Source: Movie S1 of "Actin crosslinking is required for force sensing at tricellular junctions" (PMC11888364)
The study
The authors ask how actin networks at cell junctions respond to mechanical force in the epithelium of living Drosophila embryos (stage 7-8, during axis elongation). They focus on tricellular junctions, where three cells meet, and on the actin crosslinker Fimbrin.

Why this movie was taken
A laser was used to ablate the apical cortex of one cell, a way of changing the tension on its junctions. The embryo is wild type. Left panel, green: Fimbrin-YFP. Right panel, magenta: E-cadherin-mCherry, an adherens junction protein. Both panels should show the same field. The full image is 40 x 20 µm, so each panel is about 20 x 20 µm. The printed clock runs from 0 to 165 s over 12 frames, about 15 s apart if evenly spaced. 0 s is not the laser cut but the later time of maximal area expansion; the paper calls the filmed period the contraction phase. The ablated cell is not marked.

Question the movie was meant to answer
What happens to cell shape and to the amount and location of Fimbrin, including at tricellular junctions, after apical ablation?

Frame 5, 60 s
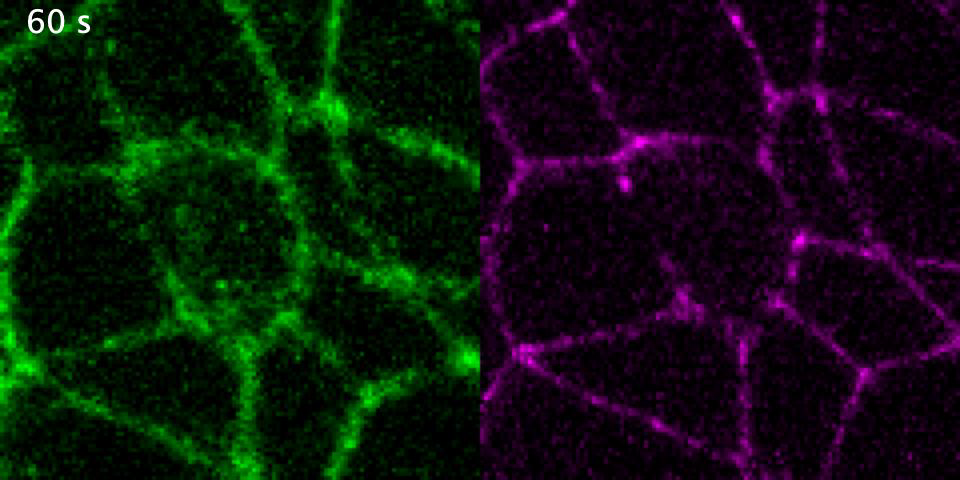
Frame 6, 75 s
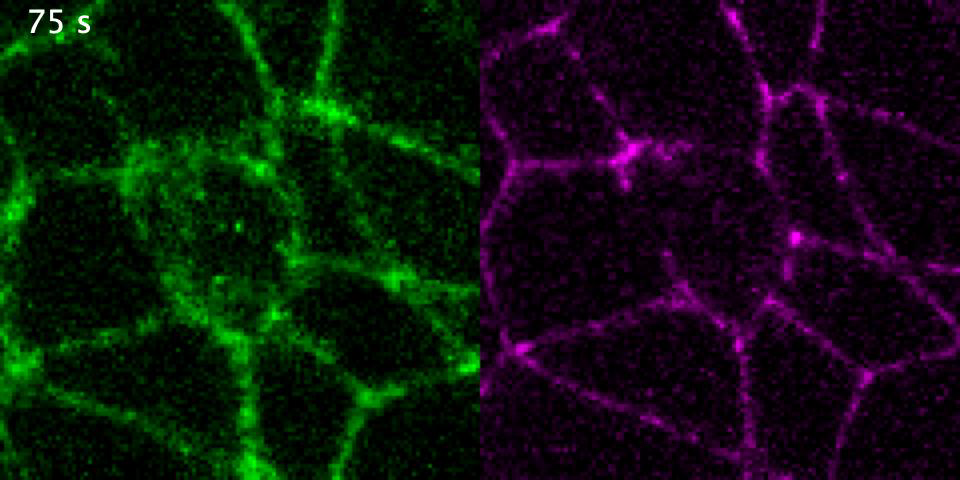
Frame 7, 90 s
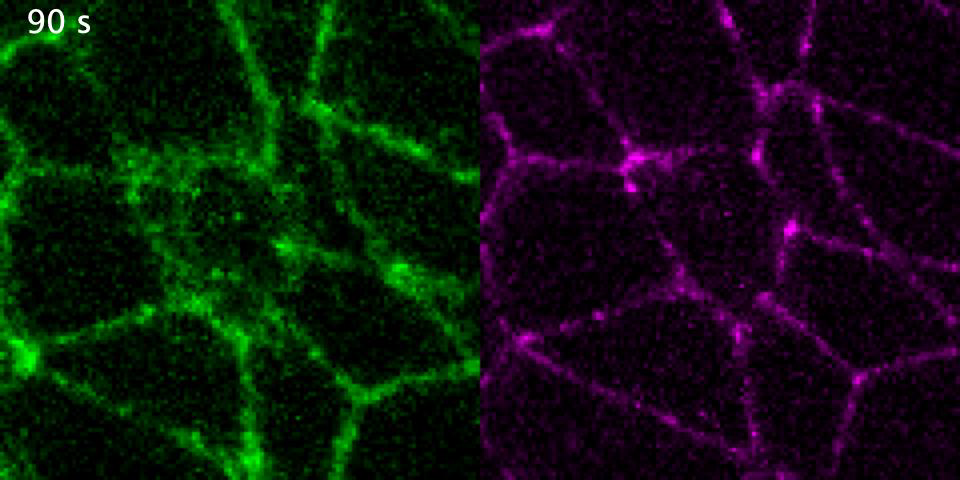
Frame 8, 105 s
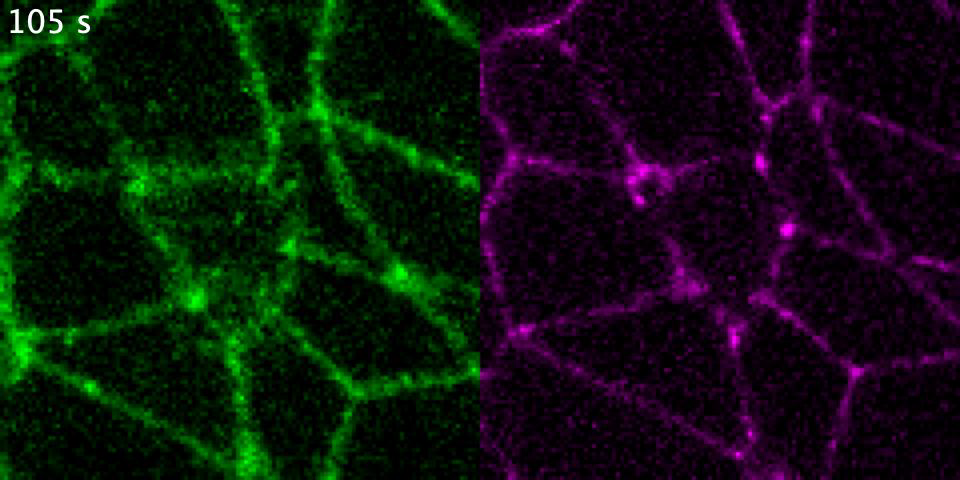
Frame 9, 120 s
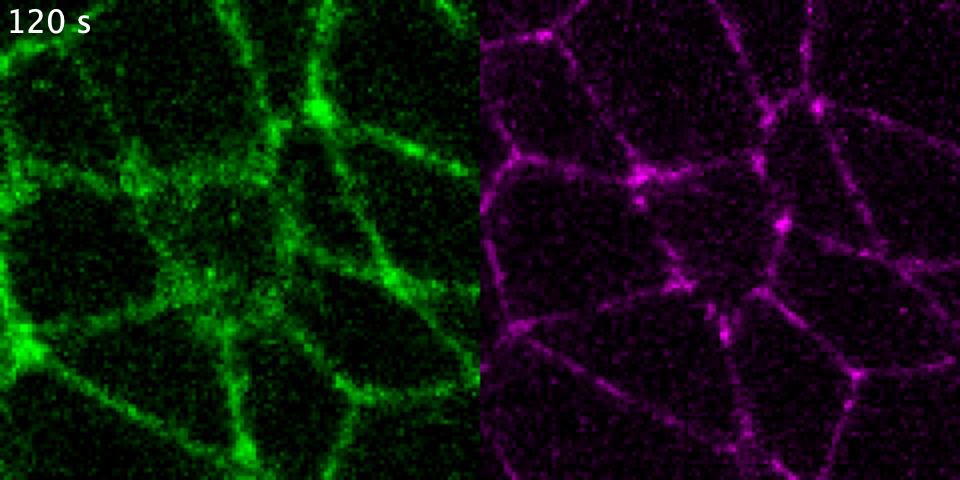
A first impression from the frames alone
Two apical Fimbrin-channel puncta hold their spacing while the wounded cell shrinks around them. Seen in frames: two spots recur at nearly the same places from 60 to 165 s, though the lower one is hard to separate from the nearby junctional focus at 105 s. By eye they stay roughly 2.2-2.5 µm apart and show only a small shared shift, while the cell's area falls from about 41 to 25 µm². The notes mention puncta only at 60 s and never follow them. Inference: structures carried by a uniformly contracting medial cortex should approach each other by about a fifth over this interval, and these do not clearly do so. They could be stable actin clusters anchored to something that does not contract, evidence that shrinkage is concentrated at the margin rather than across the medial cortex, or fluorescent laser marks on the cell or vitelline membrane. A laser-mark origin would help confirm which cell was cut and give an internal fiducial, and the marks would need excluding from medial Fimbrin measurements.

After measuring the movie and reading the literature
Two dots keep spacing over shrinking wounded cell
In one laser-wounded fly embryo cell, one pair of tiny dots in the Fimbrin channel stays about 2.5 micrometres apart in 8 of 8 frames (105 s) while the cell's outline loses roughly a third of its area; what the dots are, and why they do not draw together, is untested.

The tests that would identify these dots cannot be run: there are no frames before the cut, no z-stack, no embryo without YFP, no F-actin marker and no second Fimbrin movie. What follows concerns one pair of dots in one cell.

The observation stands. After its apex is cut, the cell expands and then contracts. From 60 to 165 s two dots, 0.3-0.4 µm wide, can be fitted in 8 of 8 frames. They stay 2.48 ± 0.08 µm apart, with a trend of -3.4 ± 3.4%. The lower dot is already fitted at 45 s; the upper is not. The pair is not rigid: its long component shortens from 58 to 51 px between the end frames, the other lengthens, and it turns about 6 degrees.

The cell outline loses 32% of its area. Uniform deformation of six vertices predicts a late/early spacing ratio of 0.87 (0.83-0.91); observed is 0.99 (0.95-1.02). All six leave-one-out predictions (0.84-0.93) lie below the observed value, but the gap narrows when the vertex nearest the lower dot is dropped, and end frames alone differ less: -8% against -14%. Uniform contraction is therefore disfavoured for this pair.

Uneven contraction would suffice. Distances from the upper-left vertex fall by 26-31%, while C-D and C-E hold. But distances across the cell from vertex B fall by about 15%, and no measurement was made of the cortex under the dots, so a quiet patch is inferred.

Are the dots in the cell? For: they turn more than the surrounding field, ending near the rotation of the cell's vertices, and the projection starts at the junctional plane, below the vitelline membrane. Against: the rotation timing differs, at frame 8 the cell fits their position no better than the field, and their net motion is within 0.3 µm of whole-field translation. Vitelline marks (about 20%) and autofluorescent bodies (about 25%) remain open. mCherry signal is not reliable, with a weak unregistered positive for the upper dot; a dim early pair is not excluded.

The source figure showing this experiment, Fig. 2K-L, was opened, with Fig. 5 and Fig. S2; it plots junctional Fimbrin only. Fig. 3J-L, the Canoe version, was known by caption only. Ten searches found no report of such dots; the nearest other paper opened, PMC9497110, concerns wound actin rings. This is a real, small observation without a tested cause.

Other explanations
(a) Laser marks on the vitelline membrane, about 20%. For: near-constant spacing; single-point pulses were fired; the pair shares stage or tissue jitter (step correlation 0.96, 0.95) and ends only 0.3 µm from whole-field translation. Against: the upper dot is not fitted at 0-45 s although the cut precedes 0 s; the Fimbrin projection is 5 slices starting at the first in-focus junctional plane, which should exclude the membrane above; dots are sharp; the pair turns more than the field. Not decisive: focus may have changed, and the pair score in frames 1-4 is at the 89th-96th percentile, so a dim early pair is not excluded.
(b) Laser damage or other autofluorescent bodies inside the cell, about 25%. For: small, bright, persistent. Against: no reliable mCherry signal. Unregistered, the upper dot scores 4.0 (null SD 2.5, 93rd percentile), a weak positive; after registration -2.2 (SD 2.8); the lower dot scores -6.0 and -0.5. YFP-only autofluorescence cannot be excluded.
(c) Clusters tied to something that does not contract, about 6%: fits the spacing, but no anchor is visible and the vector changes.
(d) Noise, camera pixels or different objects in successive frames, about 4%: 8 of 8 frames fitted, wider than a native pixel, move with the jitter.
Endocytic actin patches as a form of the favoured reading: fungal fimbrin patches last 12-14 s (abstract), far below 105 s.

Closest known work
Opened: PMC11888364 (source; passages, not in full): same movie and assay, reports contraction and junctional Fimbrin rise; no medial dots or strain within the apex in the passages read. PMC9497110 (passages): review of cell-wound actin rings and crosslinkers; same theme of actin remodelling around a wound, but no long-lived Fimbrin dots in the passages read; nearest other paper opened. Abstracts only: PMC5783953, model of medial actomyosin with affine deformation at low contractile stress and coalescing dense regions; PMC12422587, fungal fimbrin patches lasting 12-14 s. Left as new: one pair of Fimbrin-channel dots, 105 s or longer, spacing not following the cell outline. Ten searches of titles and abstracts found no such report and none on vitelline marks in this assay; figures and supplements of other papers were not searched.

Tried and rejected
Noise or mistaken identity: rejected (8 of 8 frames). Presence from 0 s: pair score at the 91st, 95th, 96th and 89th percentile in frames 1-4, against at least 99.6th in frames 5-12; weak early signal not excluded. mCherry counterpart: none reliable; the same stack finds green strongly (65 and 83, null SD 4.0 and 6.6). Square root of area as the null: replaced by affine prediction with leave-one-vertex-out. Texture tracking around the dots: inconclusive. Cross-movie counts of persistent spots: not comparable between markers. Separating cell-borne dots from fixed marks by motion: inconclusive. First script failed on a missing module.

